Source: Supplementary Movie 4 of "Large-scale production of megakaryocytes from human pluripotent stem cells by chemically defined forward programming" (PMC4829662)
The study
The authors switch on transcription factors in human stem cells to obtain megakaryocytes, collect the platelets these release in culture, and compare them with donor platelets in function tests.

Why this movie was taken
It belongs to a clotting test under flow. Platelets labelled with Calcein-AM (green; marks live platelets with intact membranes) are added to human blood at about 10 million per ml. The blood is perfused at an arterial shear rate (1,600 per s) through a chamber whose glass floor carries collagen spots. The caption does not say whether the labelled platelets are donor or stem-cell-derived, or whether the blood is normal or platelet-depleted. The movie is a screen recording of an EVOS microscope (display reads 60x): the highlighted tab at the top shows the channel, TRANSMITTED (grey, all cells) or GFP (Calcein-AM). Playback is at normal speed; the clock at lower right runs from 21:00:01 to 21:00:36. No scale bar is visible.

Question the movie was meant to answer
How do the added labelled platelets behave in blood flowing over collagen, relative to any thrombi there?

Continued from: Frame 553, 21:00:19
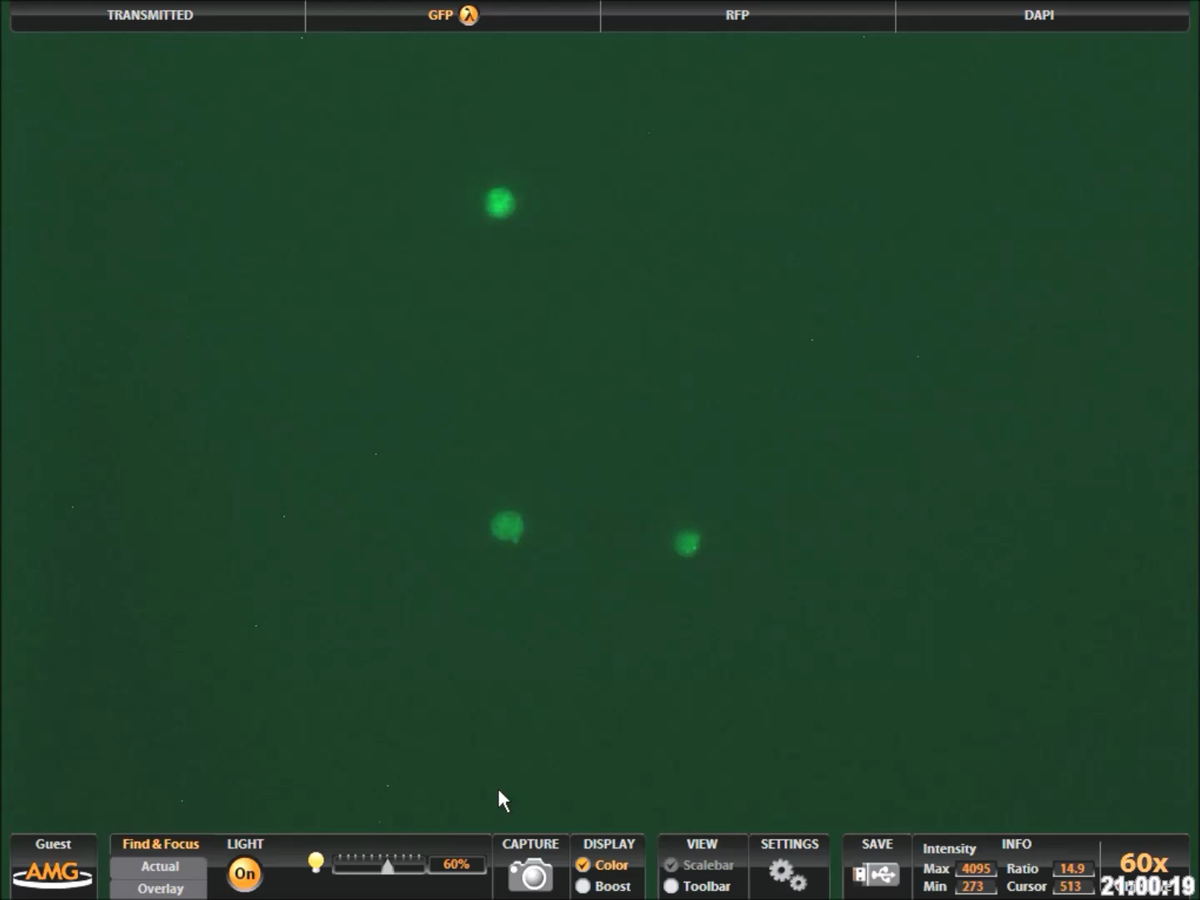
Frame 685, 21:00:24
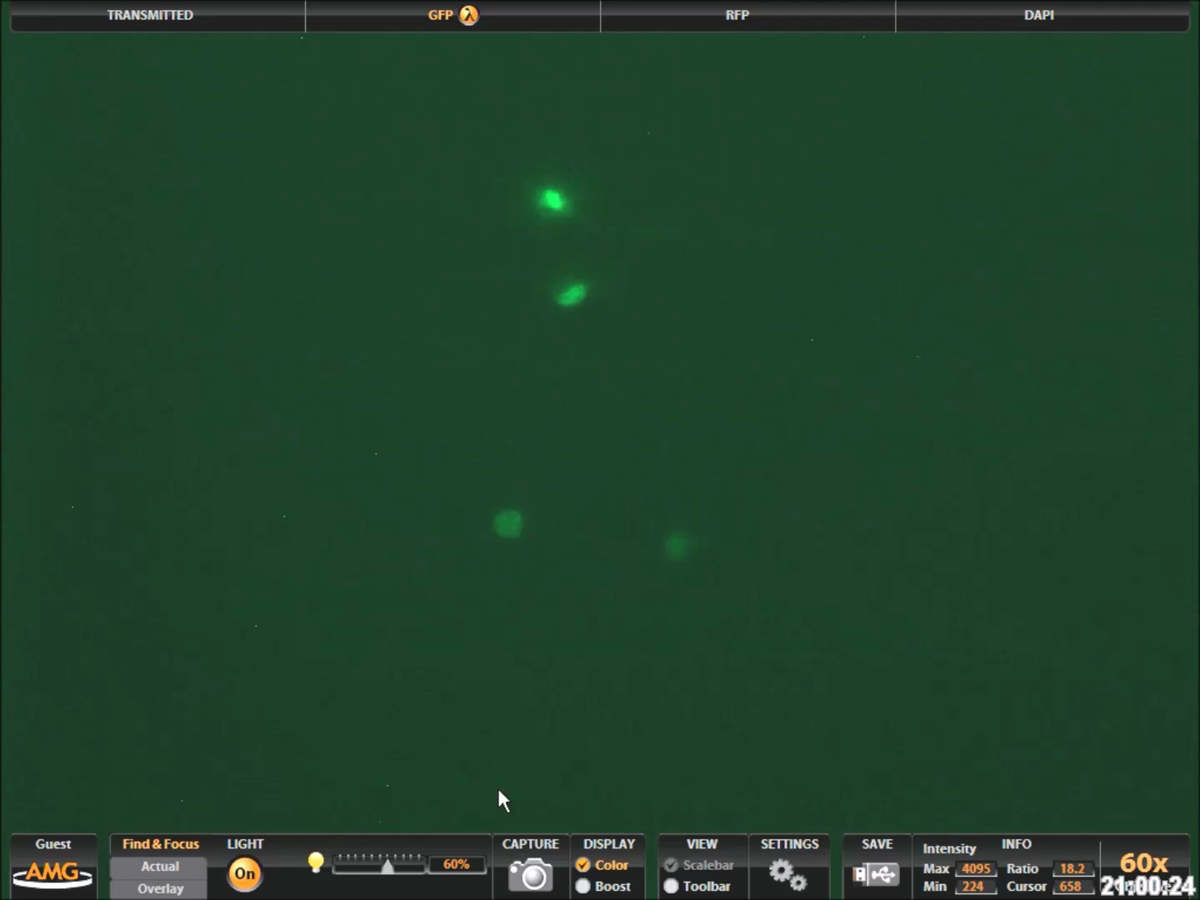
Labelled platelets on this surface are turning over: one holds, one lets go, one weakens and two arrive. The platelet farthest across the flow slides downstream, dims and is lost within about a second, so its bonds probably failed before integrins secured it. A diffuse body lingers just downstream for a moment, perhaps the same platelet lifted from the floor.

The first platelet stays fixed, now for nearly ten seconds, favouring firm adhesion. The point at its margin fades, so a lasting pseudopod is not supported. The remaining newcomer creeps under half a body width along the flow axis in nearly five seconds, while dimming and blurring. The fixed platelet also fades while staying sharp, so part of the loss is probably bleaching, but the newcomer fades faster. Its sharp, stationary neighbour argues against stage drift or a general focus change; it may be lifting from the floor or leaking Calcein, as strongly activated platelets may do.

At about 21:00:24 two brighter, slender platelets appear upstream of the vacated site. One settles close to where the lost platelet first braked, and the other near where two labelled bodies had briefly lingered. They are tilted to the flow rather than smeared along it, so probably tethered. Repeated stops at the same places suggest a sticky patch or hidden aggregate there, though so few arrivals leave room for chance.

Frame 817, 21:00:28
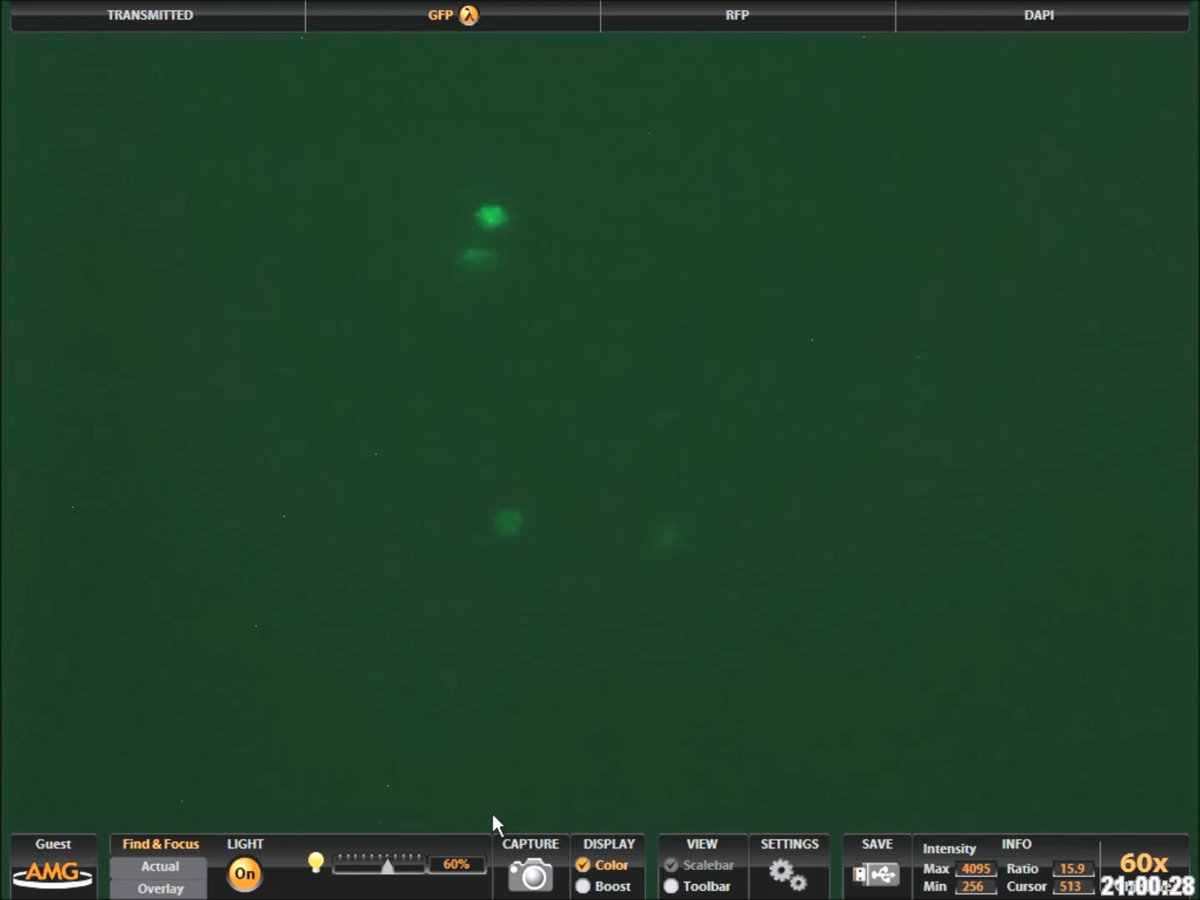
The two newest labelled platelets are moving by stick-slip: each holds, slips about one and a half body widths downstream within about half a second, then catches again. The one nearer the long-held platelet slips first, the other about a second and a half later, stopping beside the first. Such jumps fit GPIb–von Willebrand factor bonds failing and re-forming. The second slipper then holds for some two seconds with a more angular, pointed outline, perhaps early pseudopods as integrins take over.

Its partner meanwhile creeps obliquely, partly downstream and partly across the flow, until they lie less than a body width apart, not clearly touching. A hidden unlabelled aggregate could have stopped both, modestly favouring the sticky-patch idea. The partner also dims, blurs and flattens. Bleaching probably explains part of the dimming, since the second slipper and the fixed platelet fade at much the same fractional rate as each other, while partial lifting or reorientation could explain the change of shape.

The first platelet remains fixed, now for about 14 seconds, strengthening firm adhesion. The weakening newcomer shifts by about a quarter of its width at about the time of the first slip. It becomes fainter, but has not let go.

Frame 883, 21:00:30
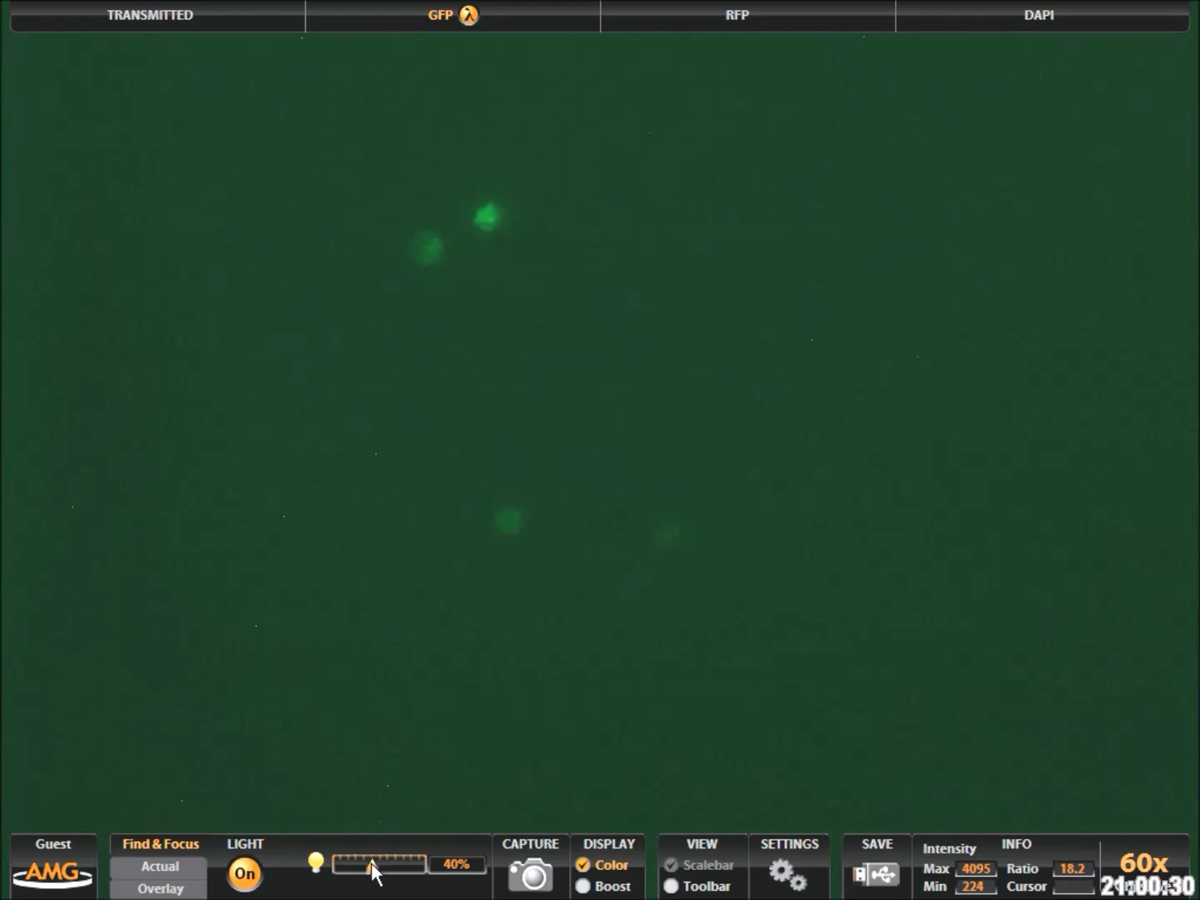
The pair of recent arrivals has separated because one platelet's hold failed and was then re-made. After lying beside the angular platelet for more than three seconds in all, the dim, flattened one jumps about one body width downstream within a fraction of a second, then slows to a creep. This is another stick-slip step, consistent with GPIb–von Willebrand factor bonds breaking and re-forming. It shows the two were not durably joined and weakens the idea that a hidden aggregate had caught it firmly.

As it slips, its narrow profile becomes a broad, rounded one. A discoid platelet turning from edge-on to face-on would explain this, favouring reorientation over Calcein loss for its earlier flattening, though a change of height could contribute.

The angular platelet creeps only a fraction of its width and becomes more compact, so its hold is stronger but not complete. The first stays fixed, now about 16 seconds. The weakening newcomer stays in place and has almost stopped fading, so its earlier decline was not a steady progress toward release.

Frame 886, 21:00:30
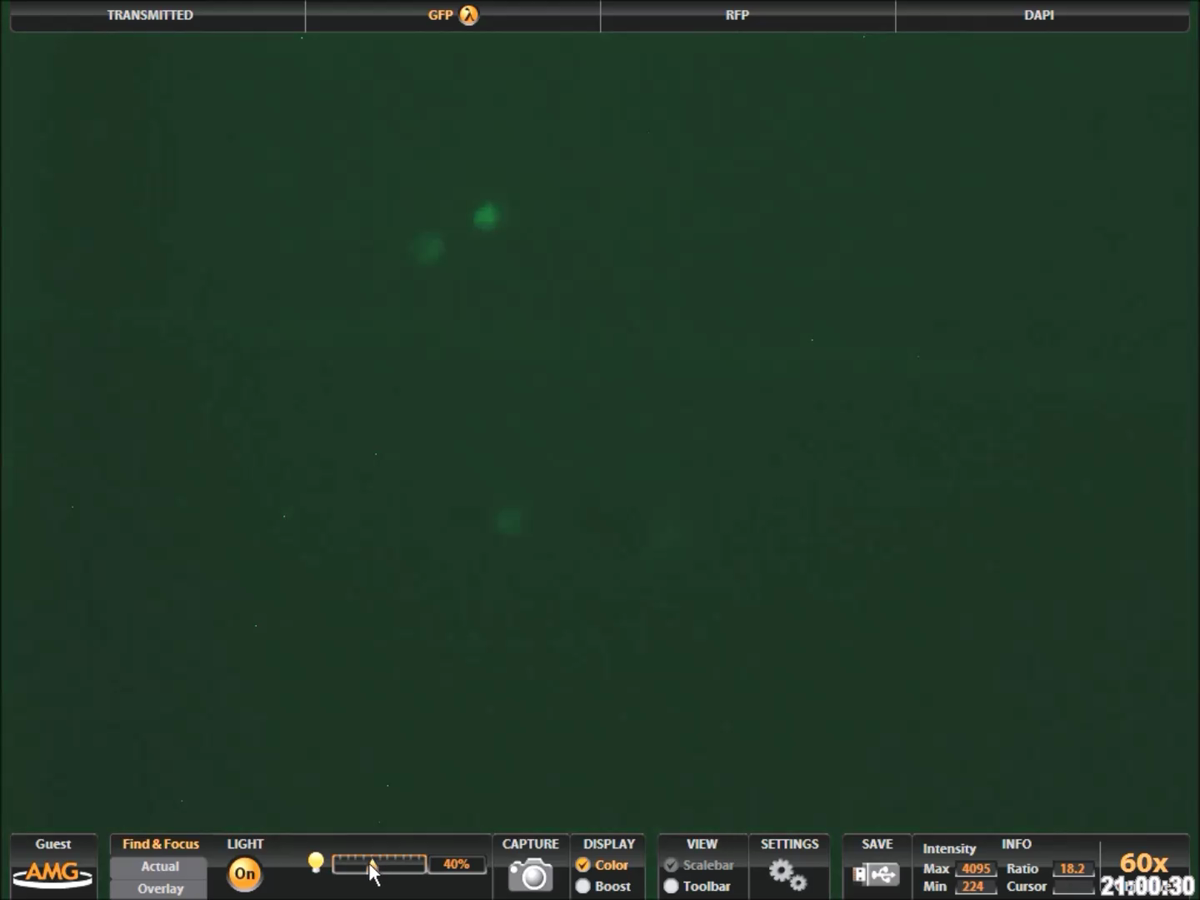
The labelled platelets show no clear biological change over this fraction of a second. All three that remain clearly visible keep their places. The broad, rounded platelet that has just slipped moves by no more than a small fraction of its width, so its re-made hold survives this brief interval, though that is too short to show integrin locking. The angular platelet and the long-held one also stay put.

All the platelets and the background dim together as the excitation falls, so this loss of signal is not evidence of Calcein leaking or of platelets lifting off. The weakening newcomer is now only a diffuse trace at its old site, and in this light its release cannot be judged.

A very faint band running lengthwise between the two pairs of platelets is probably another labelled cell carried past above the focal plane. If so, blood is still flowing and the held platelets are still resisting drag.

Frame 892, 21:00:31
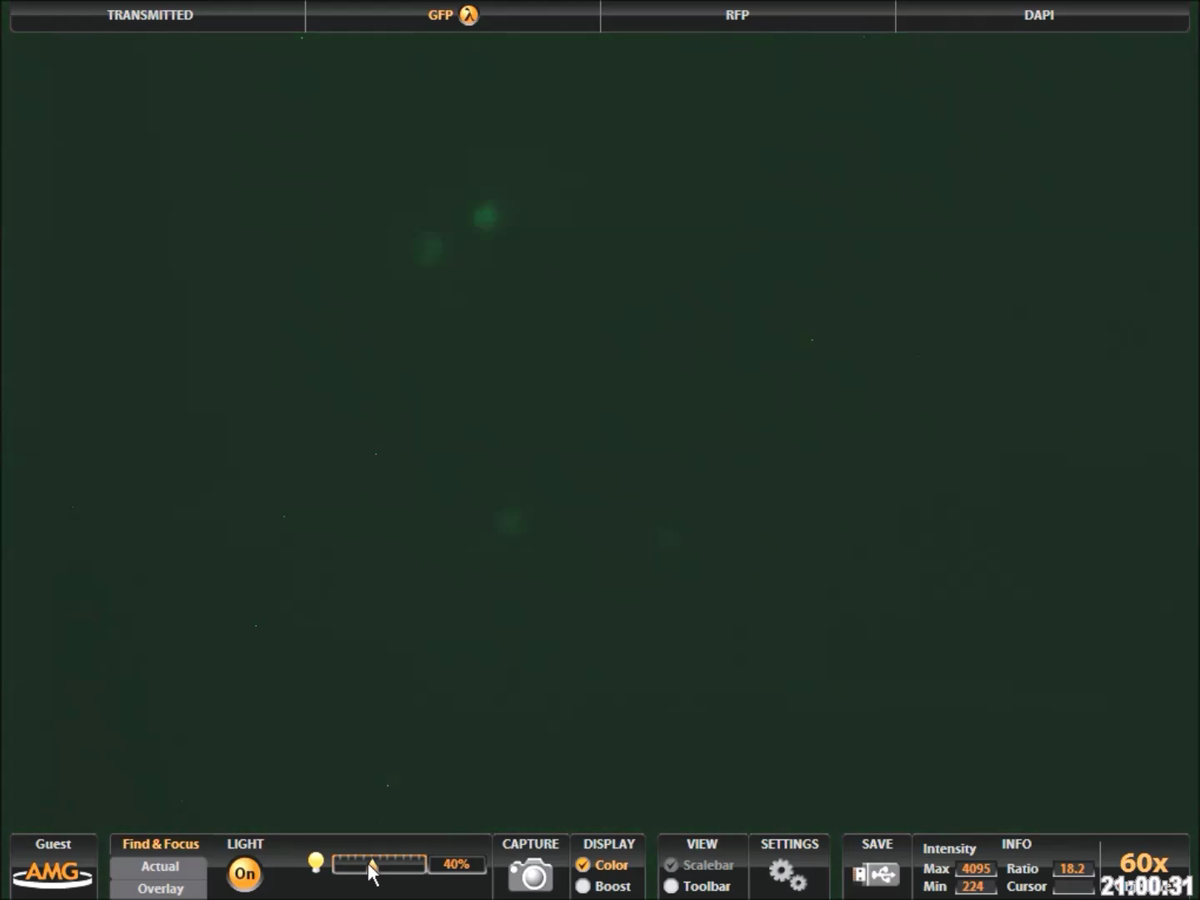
The labelled platelets again stay where they are, held against the flow for another fraction of a second. The broad, rounded platelet has not slipped again, its angular neighbour has not moved, and the long-held platelet remains at its site. This interval is too brief to separate integrin locking from short-lived GPIb bonds.

The weakening newcomer is probably still attached. It shows as a small, faint but more compact body at essentially its old site, when in the previous frame it was only a diffuse trace. A free cell would not linger there, so its earlier fading was not detachment. Because it becomes more distinct while the excitation light drops, the change probably reflects contrast or focus, or a slight settling toward the floor, not Calcein regained.

The platelets' shared dimming follows the lamp, so it is not evidence of leakage. The faint lengthwise band has gone, as expected of a passing cell, though weaker light could also hide it.

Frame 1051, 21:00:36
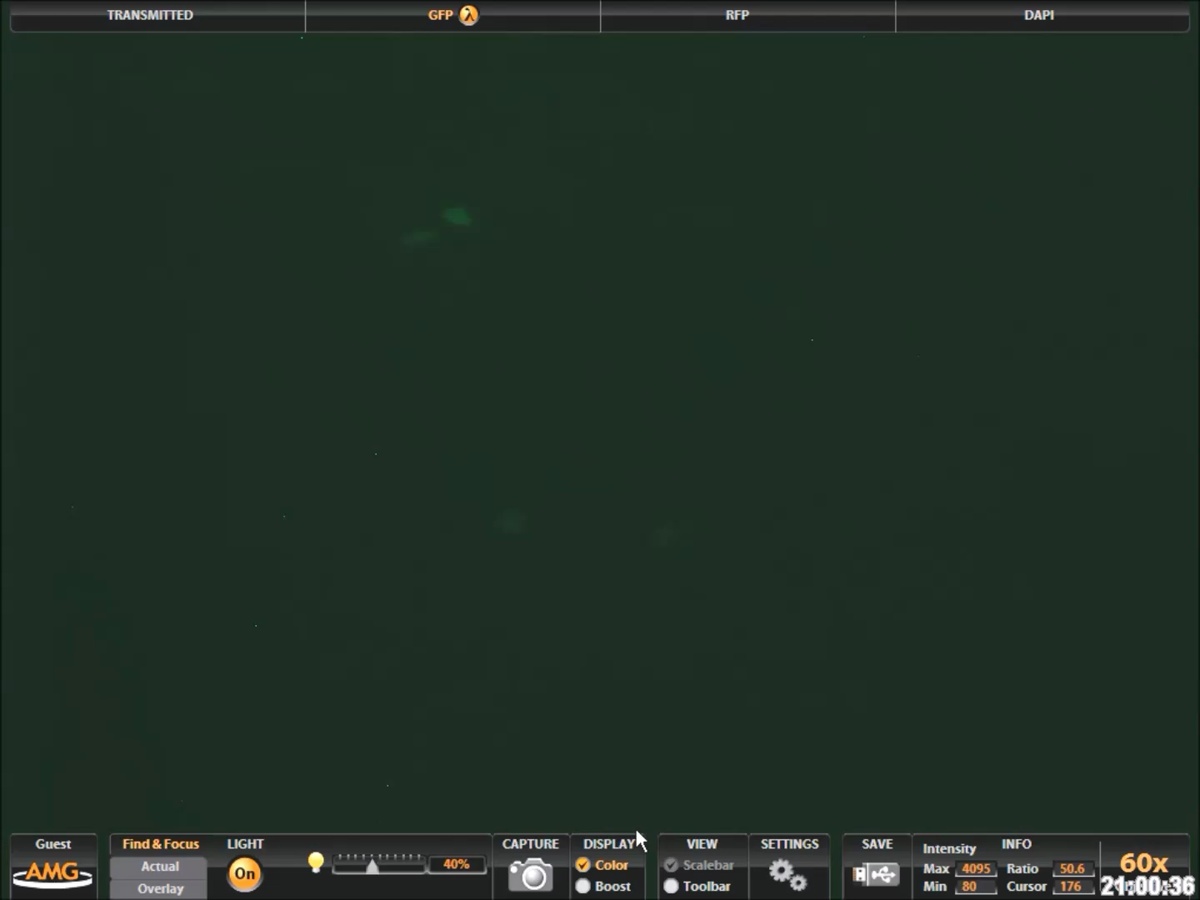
The two most recent arrivals slip together once, then catch again. Over about a second the angular platelet first creeps, then slides downstream, covering a little over half a body width in all, and becomes tapered. The broad partner shifts less, partly across the flow, and narrows again. The other two platelets keep their places, so this is not stage drift. Both then hold for about four seconds with only a slow creep, fitting renewed GPIb–von Willebrand factor tethering, perhaps with integrins taking over. Narrowing again favours a disc tilting on its bonds. A mechanical link between the two could explain the shared timing, but so could a brief flow disturbance: two far-separated platelets also slipped almost together at about 21:00:18. A labelled cell had streaked past on the far side of the pair within the second before, showing that blood was still flowing.

The pair is now closer, but contact is not clear. The long-held platelet has resisted flow for about 22 seconds, the best case for firm adhesion, while the weakening newcomer remains as a faint trace. By the end, live labelled platelets are adhering singly; whether they joined unlabelled thrombi remains hidden without transmitted light.

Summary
Platelets stop in arterial flow in two stages, known from other work: brief GPIb–von Willebrand factor tethers give stop-and-go motion, then activated integrins hold them (PMC6763557). Small, probably unlabelled aggregates already sat on the floor at 21:00:01, and were gaining and losing platelets over about four seconds. When GFP came on at 21:00:06, no labelled cell was adherent. Labelled platelets then came singly: some streaked past, and compact ones at about 21:00:08 and 21:00:13 left within about a second. One slid in, braked at 21:00:14 and stayed for the remaining 22 seconds, the best case for firm adhesion. Two more had braked by 21:00:19, while two others only touched briefly; one of the braked pair soon left, and the other faded but apparently stayed. Two further platelets arrived at about 21:00:24 and moved downstream by stick-slip until about 21:00:32, then held. Four labelled platelets remained at the end, with no evident labelled aggregate. The steady fading of fixed platelets is probably mostly bleaching, and excitation was lowered from 21:00:30, so dimming alone does not show dye loss or detachment.

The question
The movie answers partly. Live labelled platelets can tether, slip, release or hold under arterial flow (21:00:06 to 21:00:36). Comparing the transmitted view with the later stops adds something: the earlier aggregates and the half body width around them cover only about 5% of the field, yet seven of the nine compact labelled bodies stopped there at some point. The long-held one lies beside the faint lower bodies. The fading one first paused on apparently bare floor, then slid until it stopped at the chain's upstream edge. The late pair and the two brief contacts landed in the upper group; the pair then slid to its downstream end. The brief platelets of 21:00:08 and 21:00:13 stopped outside. This suggests capture at existing small thrombi. Incorporation is unproven, because transmitted light never returned, the aggregates may have changed, successive stops may not be independent, and an undetected stage shift would spoil the match.

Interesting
First, platelets at neighbouring sites behaved differently: one held for 22 seconds while others slipped or left. This could reflect differences in integrin activation or in local ligand. The behaviour is clear, the cause uncertain. Blocking αIIbβ3 or GPIb while tracking residence times would test it.

Second, slips coincided twice. At about 21:00:18 two platelets some nine body widths apart slipped within about half a second, and at about 21:00:31–32 the late pair slipped together; the long-held platelet moved neither time. A direct link could couple the late pair but hardly the distant two, so a brief flow disturbance acting on weakly held platelets may explain both. Two coincidences could still be chance, and confidence is low. Faster imaging with flow recorded and all platelets stained would help.

Third, the labelled platelets look wider than most bodies in the transmitted aggregates. They could be larger platelets, perhaps stem-cell-derived, or more spread, but fluorescence blur and focus could explain it. Confidence is low. In-focus imaging of donor and stem-cell-derived platelets in one membrane dye would test it.

